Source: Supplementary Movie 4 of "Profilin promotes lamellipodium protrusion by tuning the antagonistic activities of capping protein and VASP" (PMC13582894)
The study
The authors use CRISPR/Cas9 in B16-F1 mouse melanoma cells to disrupt profilin 1 (Pfn1), an actin monomer-binding protein, and other actin regulators. They examine lamellipodia (flat, actin-rich protrusions at the cell edge), the bundles embedded in them (microspikes), filopodia and cell migration.

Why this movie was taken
It is part of the basic description of the knockout lines. Live cells were transiently transfected with EGFP-actin, which reports actin, and seeded on laminin. There are four columns, each a different cell line: B16-F1 (unedited control), then three independent knockout clones, Pfn1-KO#6, Pfn1-KO#10 and Pfn1-KO#20. Top row: phase contrast. Bottom row: EGFP-actin fluorescence of the same cells, in greyscale. The printed clock runs from 0 to 300 s; with 61 frames this is about 5 s per frame. Scale bar 20 µm.

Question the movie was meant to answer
How do the cell edge and the EGFP-actin signal look and behave over time in each line, and does anything differ between control and knockout cells?

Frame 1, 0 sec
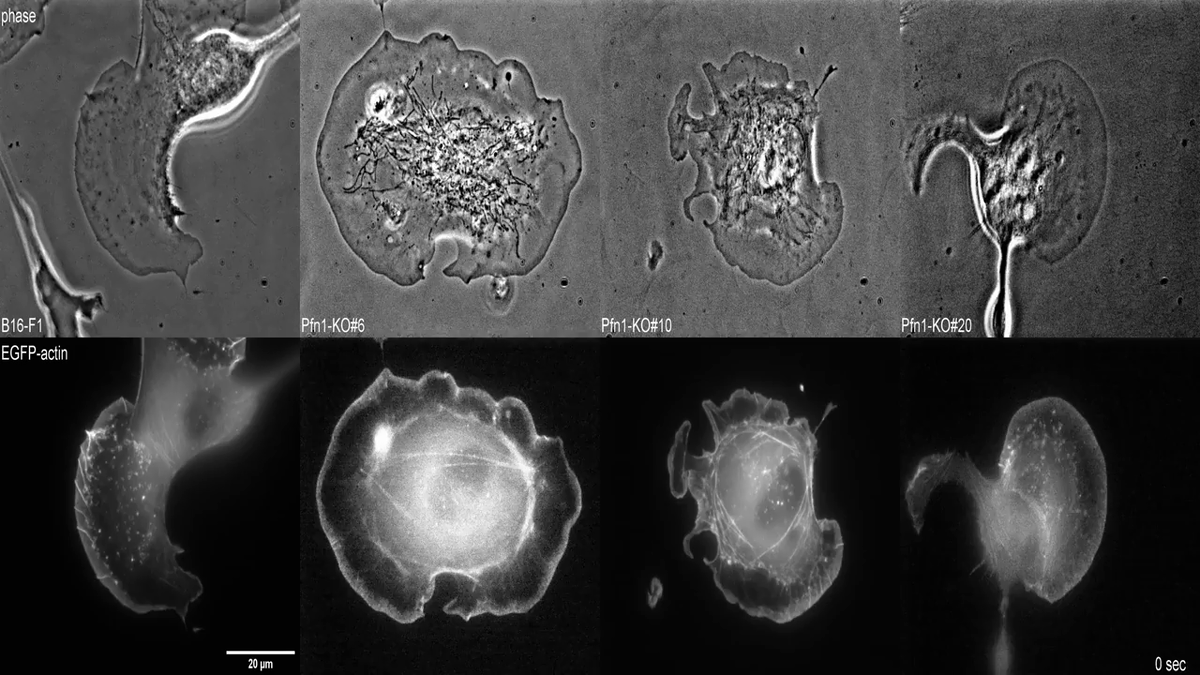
Melanoma cells crawl on laminin by pushing out lamellipodia, thin sheets in which Arp2/3 complex builds branched actin just beneath the membrane. Filaments grow at their barbed ends against the membrane, the network flows rearward and disassembles, and the monomers are recycled. Profilin 1 binds those monomers, promotes their exchange of ADP for ATP, and delivers them to barbed ends, especially through formins and Ena/VASP proteins, while limiting spontaneous nucleation. Removing it tests whether protrusion and bundling can proceed without this supply route, perhaps with help from another profilin.

At the start, all three knockout cells already have flat, actin-containing edges, so losing Pfn1 has not abolished lamellipodia. The control cell is polarised, with a crescent-shaped front crossed by slanted microspikes and actin puncta behind it. Pfn1-KO#6 is spread almost all the way round, with an actin-rich rim and long bundles around the cell body. Pfn1-KO#10 has separate protruding lobes around a cage of thick, probably contractile bundles, and a few short bundles in its lower lobe. Pfn1-KO#20 is polarised like the control, but its smooth front has a thin, faint rim and few obvious microspikes. With one cell per line and variable EGFP-actin expression, brightness cannot be compared between lines, and protrusion speed needs later frames.

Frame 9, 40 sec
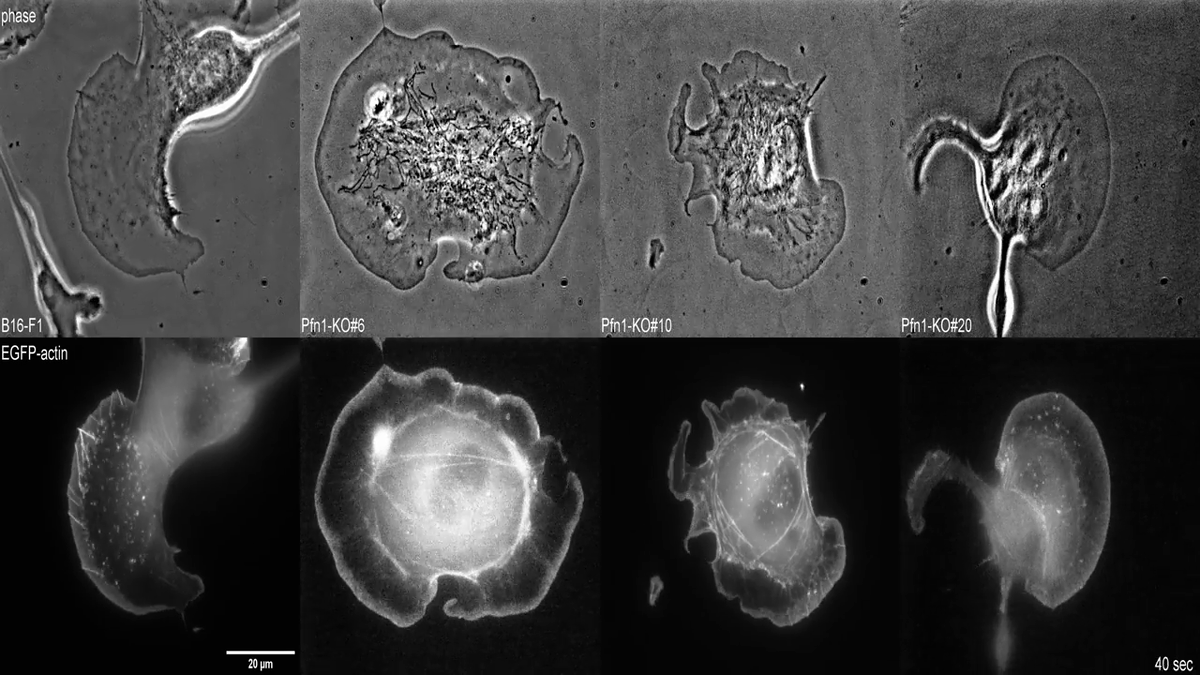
The control, Pfn1-KO#20 and part of Pfn1-KO#6 all keep pushing their edges forward, so branched-network assembly still outpaces rearward flow without Pfn1. Against the scale bar, the control front advances roughly 2 µm, and the KO#20 front and the upper and lower-left margins of KO#6 roughly 1 to 1.5 µm. One interval from one cell each cannot establish a speed defect. Control microspikes persist at the moving edge, so their filaments must keep elongating as it advances; the KO#20 front stays smooth and weakly rimmed, while its side arm narrows.

The rest of Pfn1-KO#6's perimeter moves less than 1 µm, but its sheet suddenly gives way on one flank. A notch appears at about 25 s and opens into a bay roughly 10 µm across by 35 s. That is far faster than any of its margins advance, suggesting tension-driven recoil after local adhesion loss or rupture of the thin sheet. Whether Pfn1 loss weakened it is unknown.

Pfn1-KO#10 gains about 1 µm at its lower lobe, while its opposite crescent-shaped lobe thins and its thin lateral projection shortens. Its central bundles persist.

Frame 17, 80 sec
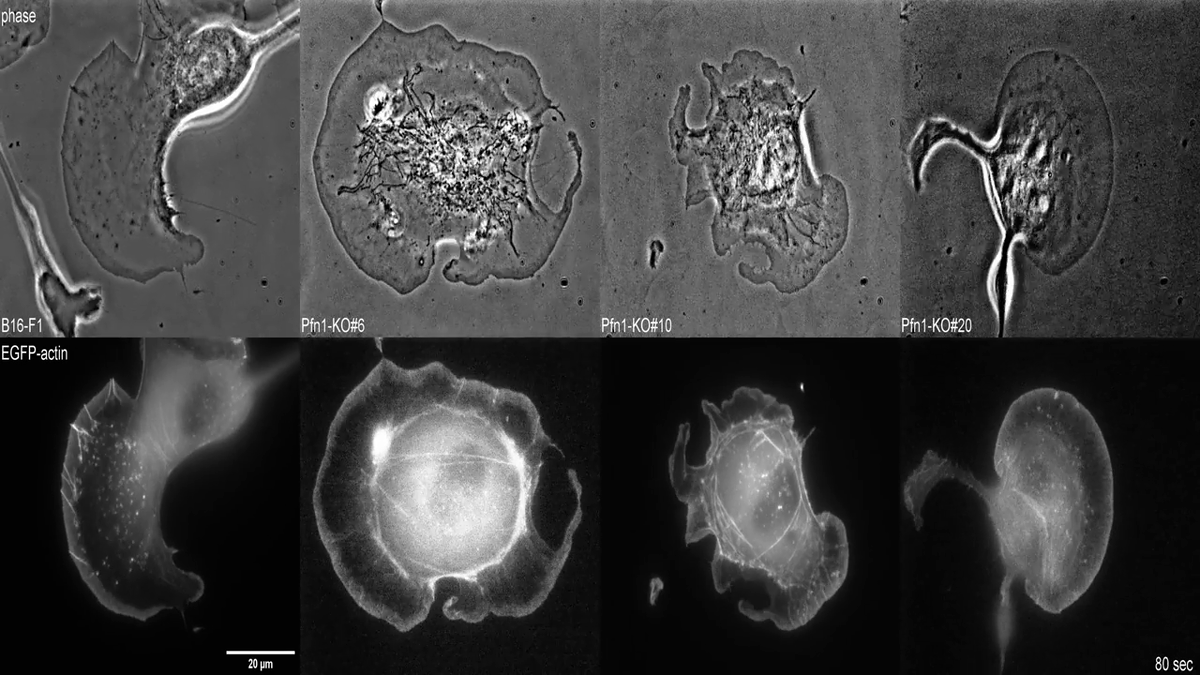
The thin sheet keeps failing in two of the knockout cells while their other edges hold or advance. In Pfn1-KO#6 the bay lengthens along the flank to 25 to 30 µm and keeps deepening until about 80 s, almost to the bundles around the cell body. It leaves the former rim as a slender, actin-containing arm. Because inner cytoplasm withdraws while the outer strip stays put, tension-driven recoil past a still-adherent margin fits better than ordinary edge retraction. The upper margin meanwhile gains about 1 µm.

Pfn1-KO#10 fails in the same way but more abruptly: between 75 and 80 s about 30 µm² of its lower lobe clears, behind a curled rim that stays in place. The rest of that lobe still advances about 0.5 to 1.5 µm. No comparable break opens at the control or KO#20 front, so weak network cohesion or adhesion without Pfn1 is possible, but differences in spreading or contractility could also explain it.

The control front gains nearly 2 µm, still carrying microspikes, and the smooth KO#20 front about 1 µm, apparently more slowly. Behind KO#20, a swelling in the lower tail moves about 6 µm toward the cell body, probably cytoplasm returning as the rear retracts.

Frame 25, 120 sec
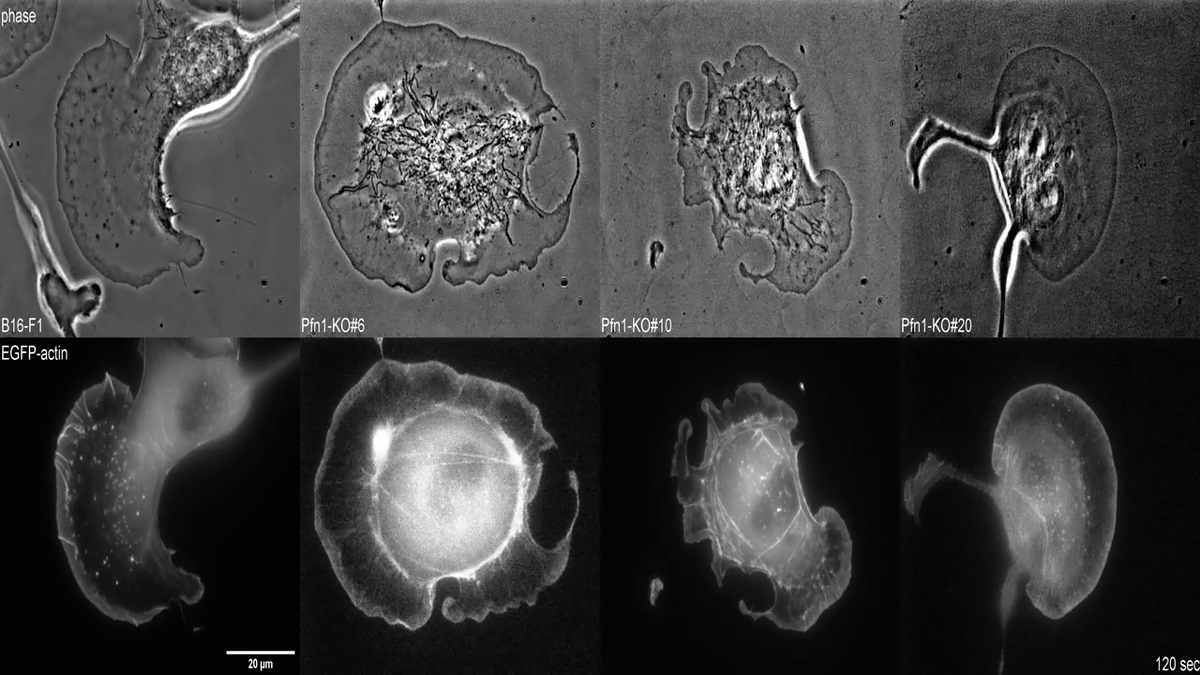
The control and Pfn1-KO#20 both keep assembling actin at the front faster than they lose it to rearward flow. The control edge gains about 2 µm and the KO#20 edge 1 to 1.5 µm, so the control's lead persists. Control microspikes remain in the advancing edge, some more tilted and curved, as expected if bundles keep elongating while the surrounding network carries them along. KO#20 advances with a smooth, weakly rimmed edge, so its protrusion does not require prominent microspikes; its tail swelling reaches the cell body and starts to merge with it.

Pfn1-KO#6 loses and regains sheet at the same time. The big bay stops deepening and its inner edge begins to creep outward by about 1 µm, while the arm around it thins to a strand with an actin-rich tip, probably still anchored there. Its upper margin gains about 1.5 µm, and the curled lobe beside a small cleft broadens. Between them, the lower margin turns from advance to retreat at about 85 s, withdrawing 2 to 3 µm and becoming toothed by 120 s.

Pfn1-KO#10's break rounds into a bay about 10 µm across, enclosed by a thin strip, while the neighbouring lobe edge creeps forward. Local adhesion and tension probably decide which outcome prevails.

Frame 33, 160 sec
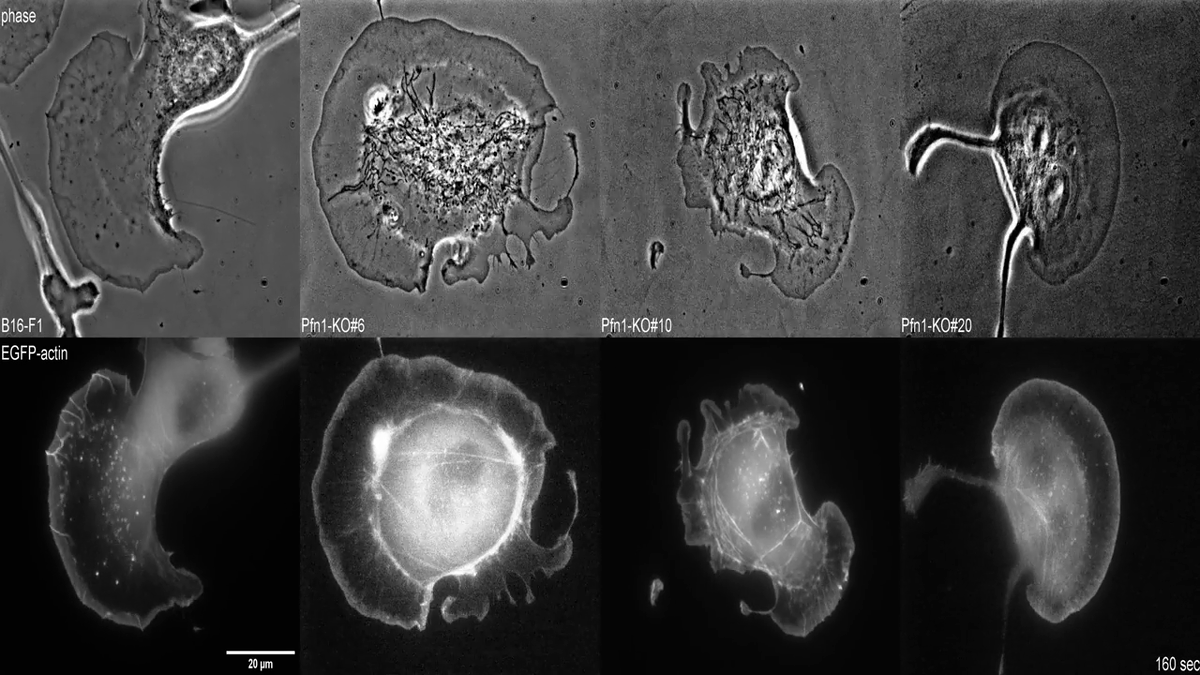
Pfn1-KO#6 now loses a second stretch of its margin while refilling the first. From about 125 s, the toothed lower sheet beside the large bay splits into slits, and by 160 s the membrane between them has withdrawn, leaving short actin-containing fingers. These are probably retraction fibres held at surviving adhesions rather than filopodia, because they appear as the sheet recedes. Within the bay, the inner edge spreads outward another 1 to 2 µm, and the upper margin advances about 1.5 µm, so branched assembly goes on in the same cell. The margin opposite the bay hardly moves.

In Pfn1-KO#10, the strip enclosing the rounded bay thins to a tail with an actin-containing tip. The same lobe advances 1.5 to 2 µm at its lower edge but stalls along its side, where dense actin spots gather, perhaps small ruffles or folds. Protrusion and failure thus coexist within one lobe.

The control again gains about 2 µm, with several microspikes now more tilted or curved, and KO#20 about 1 µm with a smooth, intact front. KO#20's stability argues that sheet breakage is not an inevitable result of losing Pfn1.

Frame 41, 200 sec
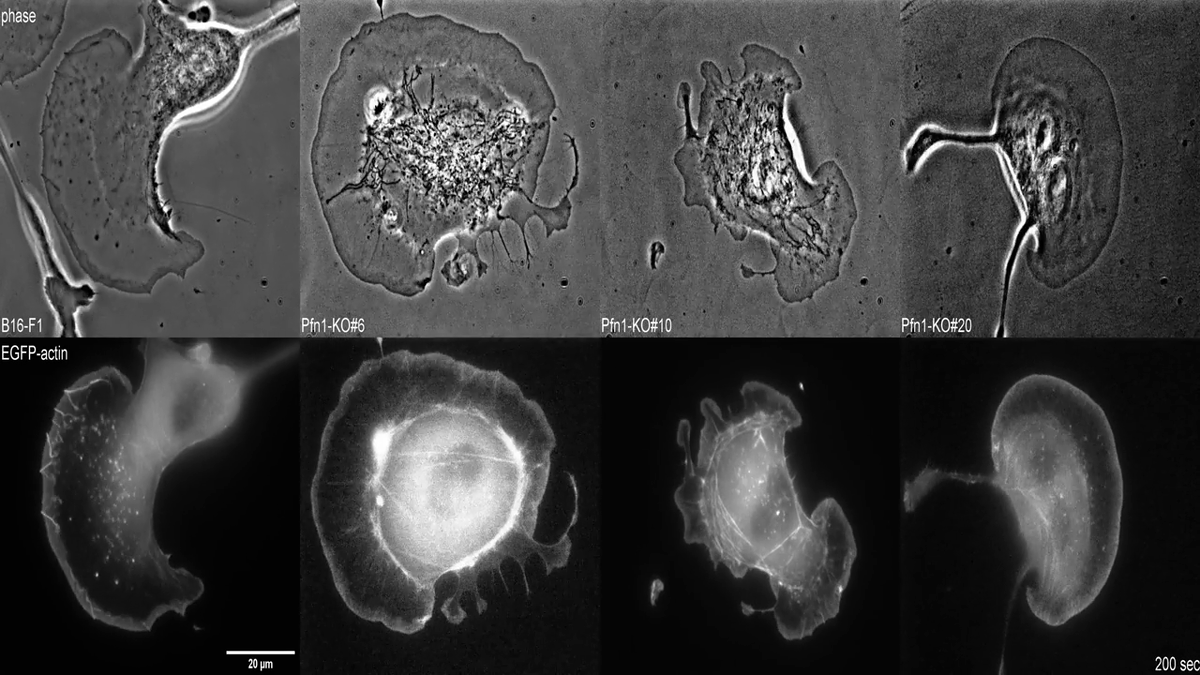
Pfn1-KO#6 is still tearing down its lower margin while rebuilding part of the flank it lost. The sheet between the lower fingers withdraws almost to the actin bundles around the cell body, leaving longer, thinner strands with outer ends that stay put. That supports retraction fibres over growing filopodia. Mostly after 175 s, the neighbouring lobe shrinks to a small remnant; its granular look in phase contrast comes from a separate phase-bright body that has come to rest on it. The sheet inside the bay keeps spreading outward by about 2 µm, so this cell can protrude again without Pfn1, probably through branched assembly fed by remaining monomers. On the opposite side, a first shallow step forms in the rim.

Pfn1-KO#10's lower lobe slows: stretches of its edge gain 1 to 1.5 µm, but others gain less than 0.5 µm. The strip around its bay thins further and its dense side spots persist.

The control gains about 1.5 µm with tilted microspikes still at its edge. Beside its cell body, the last of a thin, actin-rich sheet rounds into a compact knob, which fits retraction better than a new bleb. KO#20 gains about 1 µm with a smooth, unbroken front. The speed gap remains, but still between single cells.

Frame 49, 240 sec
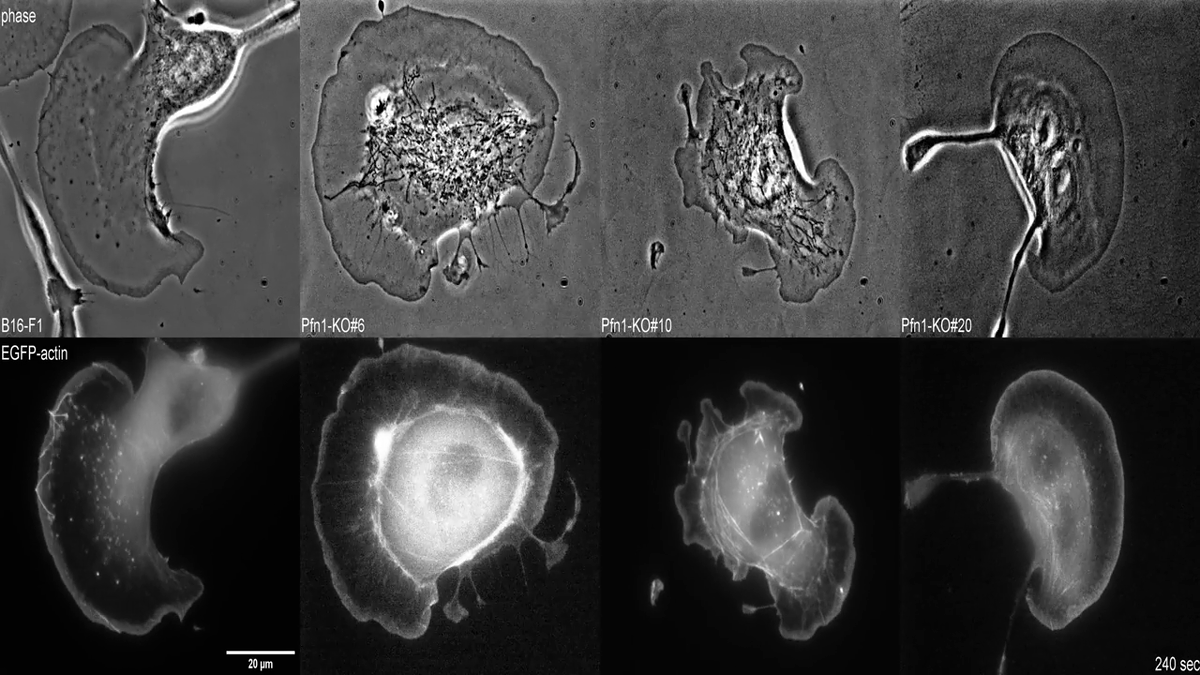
Pfn1-KO#6 now probably loses sheet mainly through tension pulling on its remaining anchors, while it keeps some capacity to protrude. Below the cell body, the last membrane between the retraction fibres withdraws until the margin lies almost flush with the thick, presumably contractile bundles. The fibres lengthen into thin stalks, and their swollen outer ends stay nearly fixed. The old arm breaks up into a beaded strand, as expected when a tether drains of cytoplasm. The sheet refilling the bay and the upper margin still creep outward by 1 to 2 µm. On the side opposite the bay, instability begins: from about 220 s a short stretch of rim folds into a dense actin crease beside a deepening step.

In Pfn1-KO#10, the strip around the bay collapses into a short stalk with an actin-containing end, and the old crescent-shaped lobe thins to a strand with a rounded tip. The lower lobe barely advances.

The control front slows to about 1 µm as several microspikes tilt almost parallel to the edge and converge, suggesting lateral drift and bundle merging. KO#20 also gains nearly 1 µm with a smooth front, so the speed gap almost closes here.

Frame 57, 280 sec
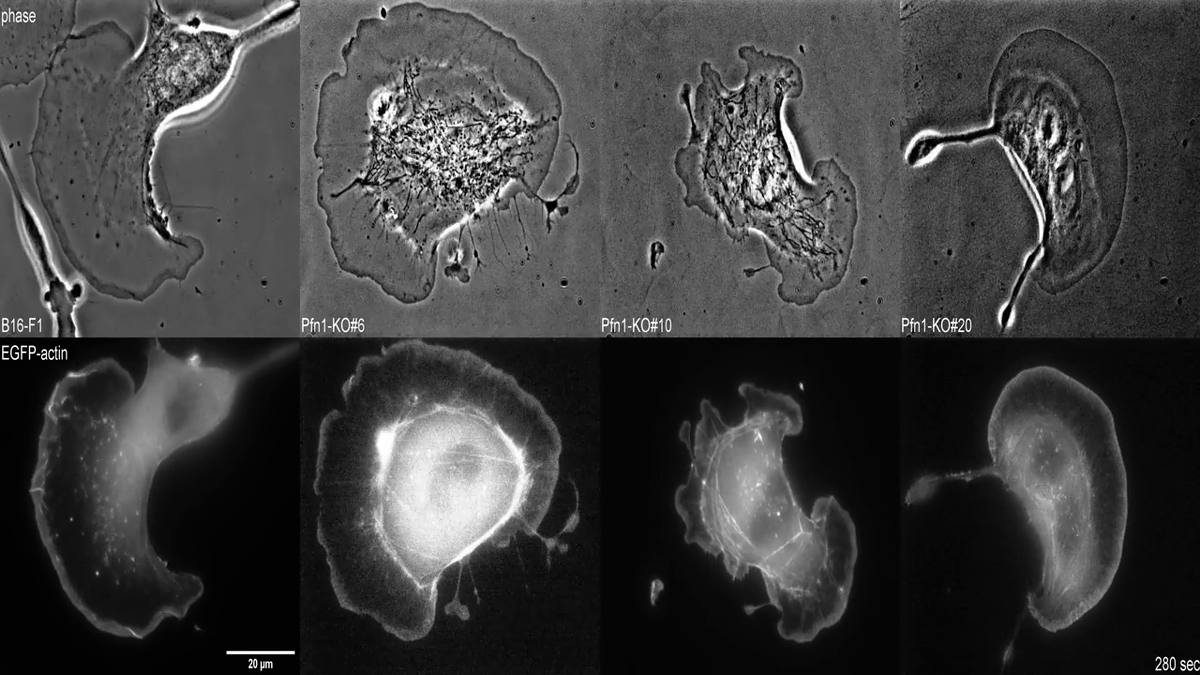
Pfn1-KO#6's instability on the side opposite the large bay now becomes open breakage. From about 260 s the step beside the dense actin crease deepens into a cleft, the crease stretches and detaches from the neighbouring rim, and a second gap opens farther along as the edge there withdraws. The rim between them keeps its actin and its position, so the failure is local, probably where adhesion gives way under tension. The sheet refilling the bay still advances 1 to 2 µm, so protrusion persists without Pfn1. The lobe beside the retraction fibres smooths its notched flank, and the old arm gathers into beads on thin strands.

Pfn1-KO#10 barely changes, suggesting a temporary balance between assembly, rearward flow and tension.

The control and KO#20 fronts each advance about 1 µm, so their speeds stay close and the difference between the lines looks weaker. Control microspikes become less distinct as bundles lie along the edge in a more continuous rim, which fits folding into the network, though softer focus may contribute. KO#20 keeps a smooth front, while a swelling in its lower tail moves several micrometres toward the cell, probably cytoplasm returning as the rear retracts.

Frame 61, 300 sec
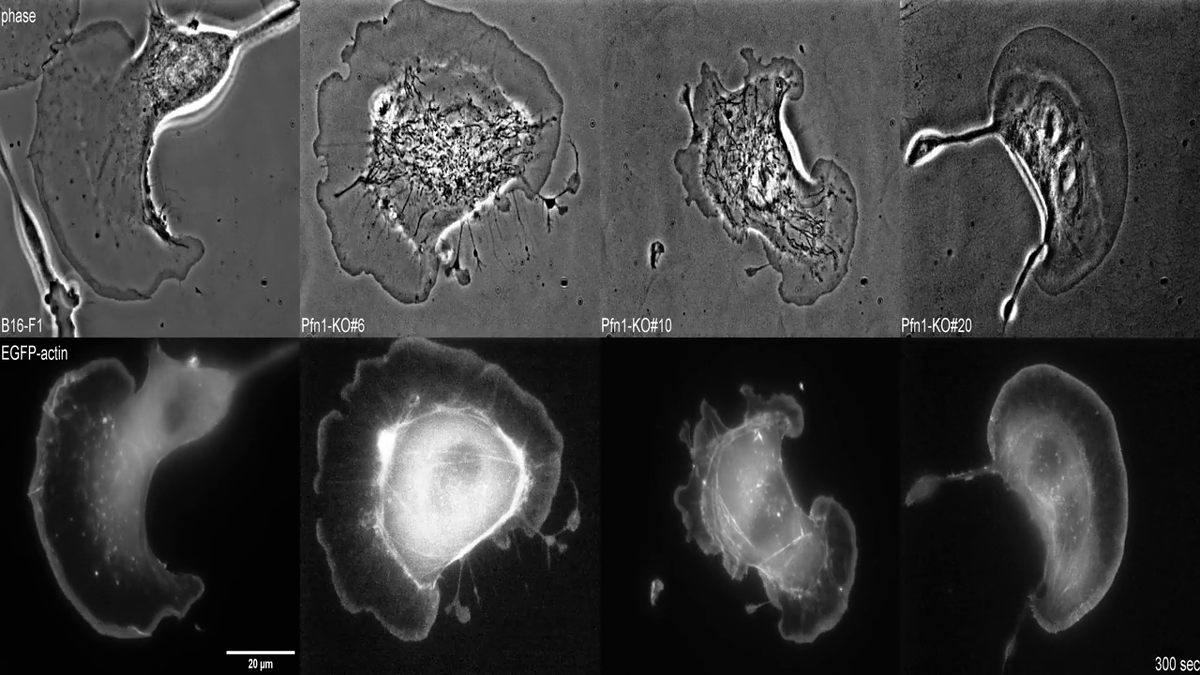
Local failure and continued assembly still coexist in Pfn1-KO#6. The clefts on the side opposite the bay persist and divide that margin into scalloped segments, and the lower outline grows more uneven. Each segment keeps an actin-containing rim and largely holds its position, so this is local withdrawal rather than collapse of the sheet. The retraction fibres stay anchored.

Pfn1-KO#10's balance proves brief: its upper lobe recedes between surviving points, leaving a ragged edge and a small finger, probably held by adhesions. Its lower lobe and central bundles hardly change.

The control and KO#20 edges each gain about 0.5 µm or less, with a continuous rim and few distinct microspikes in the control and a smooth front in KO#20.

Across the movie, lamellipodia form and advance without Pfn1, so other monomer supply must suffice. The best-advancing edges of all three knockouts gained less than the control: KO#20 about 6 to 9 µm, KO#6's upper margin up to about 8 µm and KO#10's lower lobe 5 to 9 µm, against roughly 12 µm. Two lose parts of their sheet while KO#20 stays intact. Slower protrusion and fewer microspikes fit Pfn1 loss, but one cell per line cannot establish them; weaker cohesion is less certain still.

